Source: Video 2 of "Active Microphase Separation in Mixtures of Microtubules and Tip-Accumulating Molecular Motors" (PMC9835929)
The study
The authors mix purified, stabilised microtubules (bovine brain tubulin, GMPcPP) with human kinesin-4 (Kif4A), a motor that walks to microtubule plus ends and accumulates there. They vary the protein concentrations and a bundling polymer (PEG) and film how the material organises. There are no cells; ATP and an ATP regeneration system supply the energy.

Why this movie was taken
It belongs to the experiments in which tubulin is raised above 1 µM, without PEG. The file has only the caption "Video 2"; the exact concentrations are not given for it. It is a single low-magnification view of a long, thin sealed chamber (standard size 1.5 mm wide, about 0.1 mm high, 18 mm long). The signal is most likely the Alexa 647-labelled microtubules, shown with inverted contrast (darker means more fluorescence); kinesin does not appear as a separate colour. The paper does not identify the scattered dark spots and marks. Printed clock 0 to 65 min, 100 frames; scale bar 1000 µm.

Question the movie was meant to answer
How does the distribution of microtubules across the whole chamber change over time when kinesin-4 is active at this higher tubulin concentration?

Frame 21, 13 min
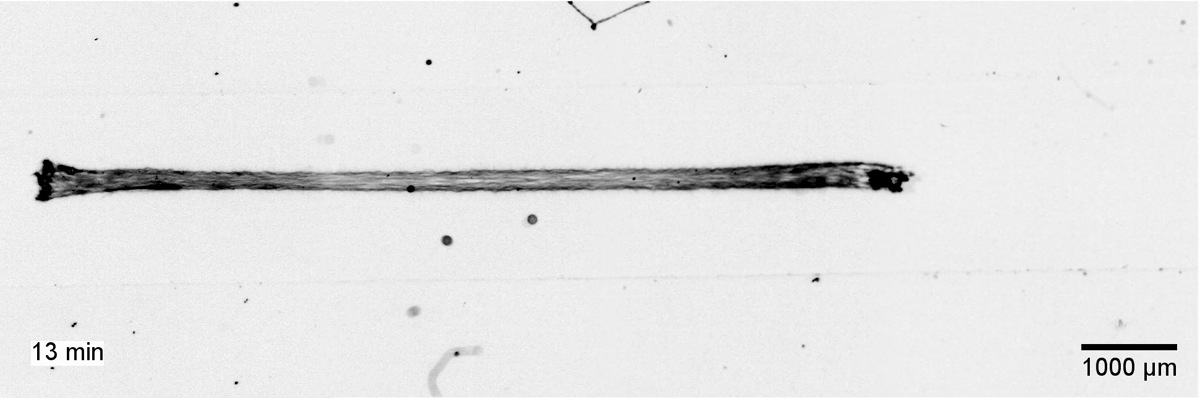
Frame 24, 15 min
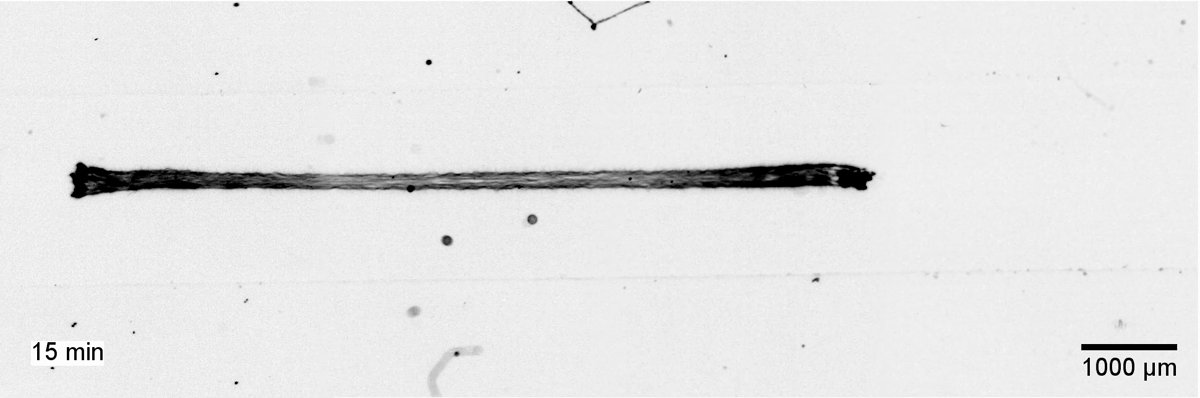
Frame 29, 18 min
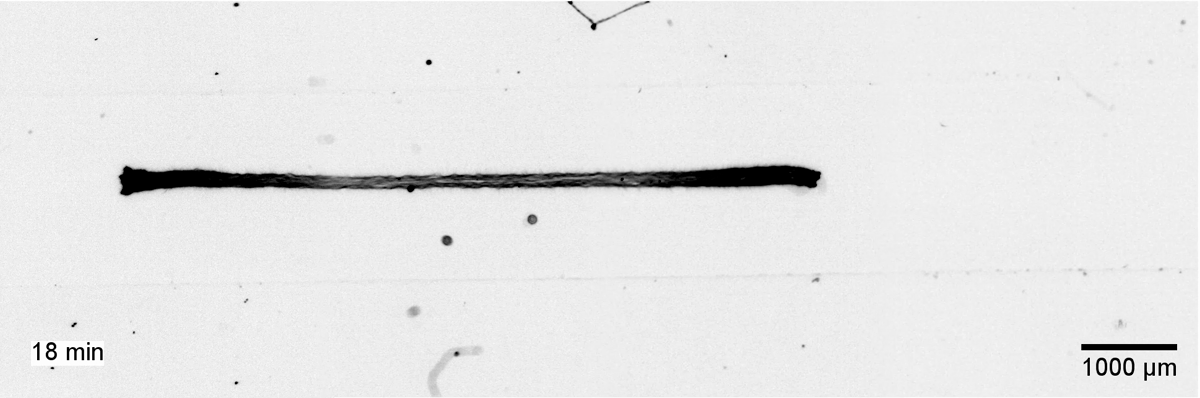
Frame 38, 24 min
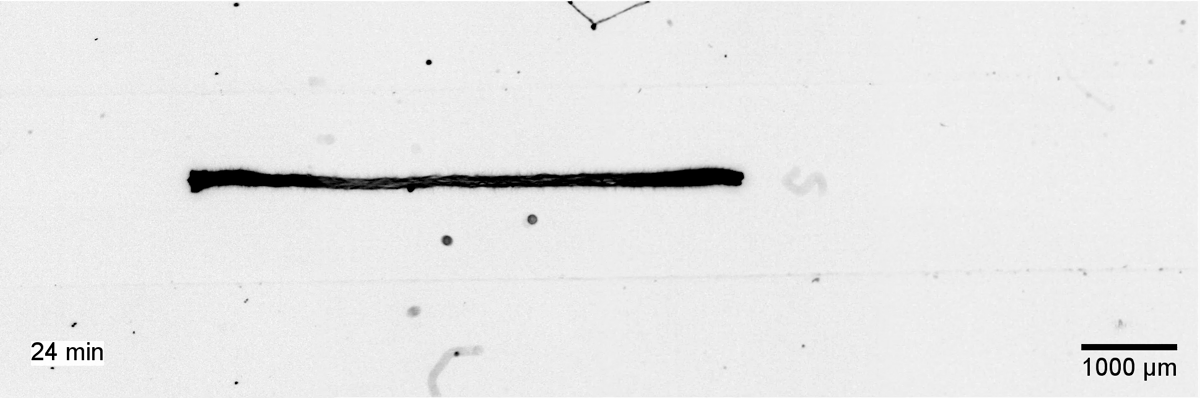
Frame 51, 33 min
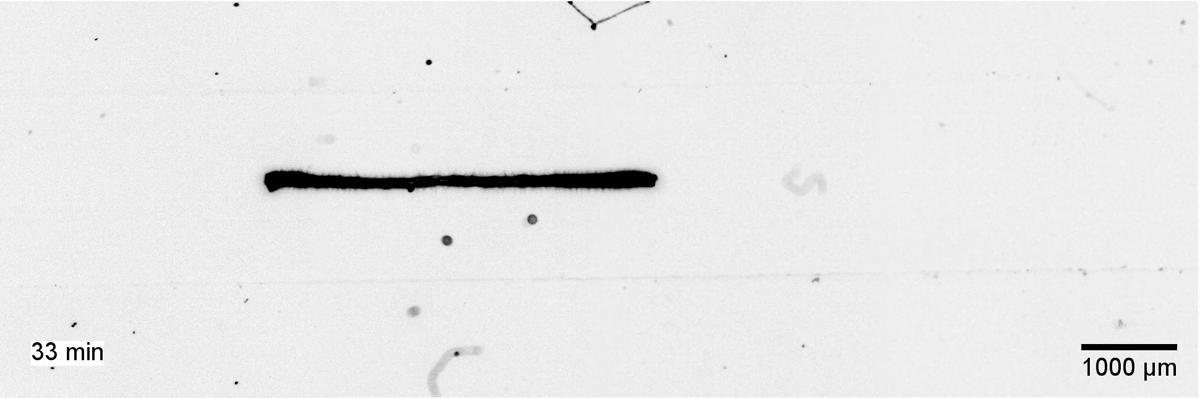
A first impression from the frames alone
Length shrinks as nearly one exponential over a four-fold range, through the arrest of thinning and the start of widening. Seen: end-to-end length falls from about 9.4 mm at 12 min to about 2.4 mm at 46 min. Each stretch checked (20-29, 29-38, 38-51, 51-64, 64-71) gives roughly 3.9-4.4% per minute. Over this time the end clumps fuse, the strand gaps close, thinning stops and the middle begins to widen, yet the rate hardly changes. Known: in dynein-driven frog egg extract networks, contraction relaxes toward a fixed final density, so its strain rate falls steadily. Here the strain rate stays flat until about 48 min. Inference: active stress and resistance must rise in proportion as the network densifies, perhaps because the same Kif4A links supply both force and internal friction. The early constancy is also odd because the ends did most of the shortening then, so the sites of contraction changed while the total rate did not.

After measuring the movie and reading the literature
Steady overall shortening hides uneven local contraction
In one film, a 9.5 mm strip of microtubules pulled together by kinesin-4 shortens by about 4% per minute until it is four times shorter, although its middle at first contracts several times more slowly than its ends and later catches up.

What is untested comes first: this is one strip in one film, with no independent repeat and no manipulation of drag, motor, ATP or chamber length. The pattern is measured; its cause is inferred.

The network first collapses sideways into a ribbon, then shortens along its length. Tracking every frame confirms the first reader's numbers: about 9.5 mm at 12.5 min to 2.40 mm at 46 min, with 5 of 5 stretches at 3.9-4.3% per minute. Over that window a pure exponential is as good as relaxation to a finite length. It is not exact: the rate dips from 4.4 to 3.84, recovers to 4.24, and falls from about 42 min to 2.5. Over the whole film a finite end length is clearly preferred.

Texture inside the ribbon shows where shortening happens. At frame 20 the outer fifths shorten at 5.5 and 8.2% per minute and the middle at 1.6. The middle then rises to 4.1-4.7, and the profile is nearly straight from about 38 min. As the total stays near 4% while the tracked interior speeds up, the tips must contribute less. Direct tracking shows slowing clearly at only one of two ends; the left outer fifth dips and returns to about 6. Only one of five fifths rises strongly.

Between 9.5 and 3.9 mm the profile fits a decay distance from the ends of 1.4-1.7 mm, as expected for a contractile fluid held back by drag. A one-dimensional version of the egg-extract model, with viscosity and drag proportional to density, gives a near-flat rate followed by decline with 0.9% error, but needs 3.3 mm and misses the early dip. Fixed at 1.5 mm it does no better on length than a model without drag (1.8% each); the evidence for drag is the uneven strain. The first reader's idea that resistance rises with density keeps support, but not as a uniform balance. The middle also speeds up as it stops thinning, which one film cannot separate.

The paper fits width; the text and Figs 2, 4 and 8 do not report length or axial strain. Edge build-up across the width is known for dynein networks, and edge-first contraction for actomyosin. The long-axis time course is a new case of known behaviour.

The 4 µM clip of Video 7 probably shows this same specimen: three debris spots, read by eye, match in spacing within about 4% after a 90° turn, and that orientation matches best. Its clock reads 51 min where this one reads 65, so the absolute rate could be about 4 or 5% per minute.

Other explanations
1. Active stress and resistance rise in proportion (first reader). Against, as a uniform balance: uneven strain until about 38 min. For: only models with resistance proportional to density fit well, and the no-drag version (4.43 -> 2.87 %/min) fits length to 1.8%. Survives in part; about 0.2 as main cause.
2. The middle is released when thinning stops: its axial rate starts rising at about 20-22 min, when its width stops falling. Against as sole cause: the 430-700 px region already rose 0.4 -> 2.4 %/min over frames 2-16, during thinning. About 0.3 as a contributor.
3. Poroelastic edge-first contraction, as in actomyosin sheets. Fits the early pattern; not separable without solvent tracers. About 0.15.
4. Clock, drift or segmentation artefact. Even clock, stationary marks, threshold-stable ends: under 0.03 for the shape; absolute rate uncertain by about 1.3x.
5. ATP exhaustion for the late fall: cannot be excluded.

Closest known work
Nearest: PMC4764591 (passages read), dynein-driven microtubule contraction. Same: edge density, velocity rising superlinearly from the centre, drag-viscosity fluid model. Differs: width only, up to 1.4 mm, near-exponential relaxation to a fixed density. Left as new: the time course along a roughly 10 mm axis, with the middle catching up, in one kinesin-4 strip.
PMC6018151 (passages read): actomyosin sheets contract from the boundary inward; edge velocity rises, then decays exponentially.
PMC11383436 (passages read): light-driven kinesin network, velocity linear in radius: a uniform-strain case.
PMC9835929 (source, passages read): width only.
PMC5067607 (abstract opening only): boundaries steer actomyosin contraction.

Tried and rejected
Pure exponential as an exact law: rejected over 20-45 and 20-100. Uniform strain: rejected before about 38 min. Constant-viscosity drag model: poor. 'Both ends slow', as first drafted: narrowed, since the left outer fifth does not decline steadily. Drag as required by the length curve: not shown.
Other contrary measurements: the right outer region sped up first (5.1 -> 9.4 %/min, frames 2-12); the fitted decay distance is unstable after about 36 min (2.3 mm, infinite, 4.2, 2.1, later 0.8-1.0); one segment value is a tracking failure (-9.5 at frame 76); windows overlap, so their counts are not independent.
Video 7 as a repeat: rejected. Orientation margin is modest (0.935 vs 0.906) and mid-clip frame matches are erratic because debris dominates. Checks crashed; a check returned nothing.

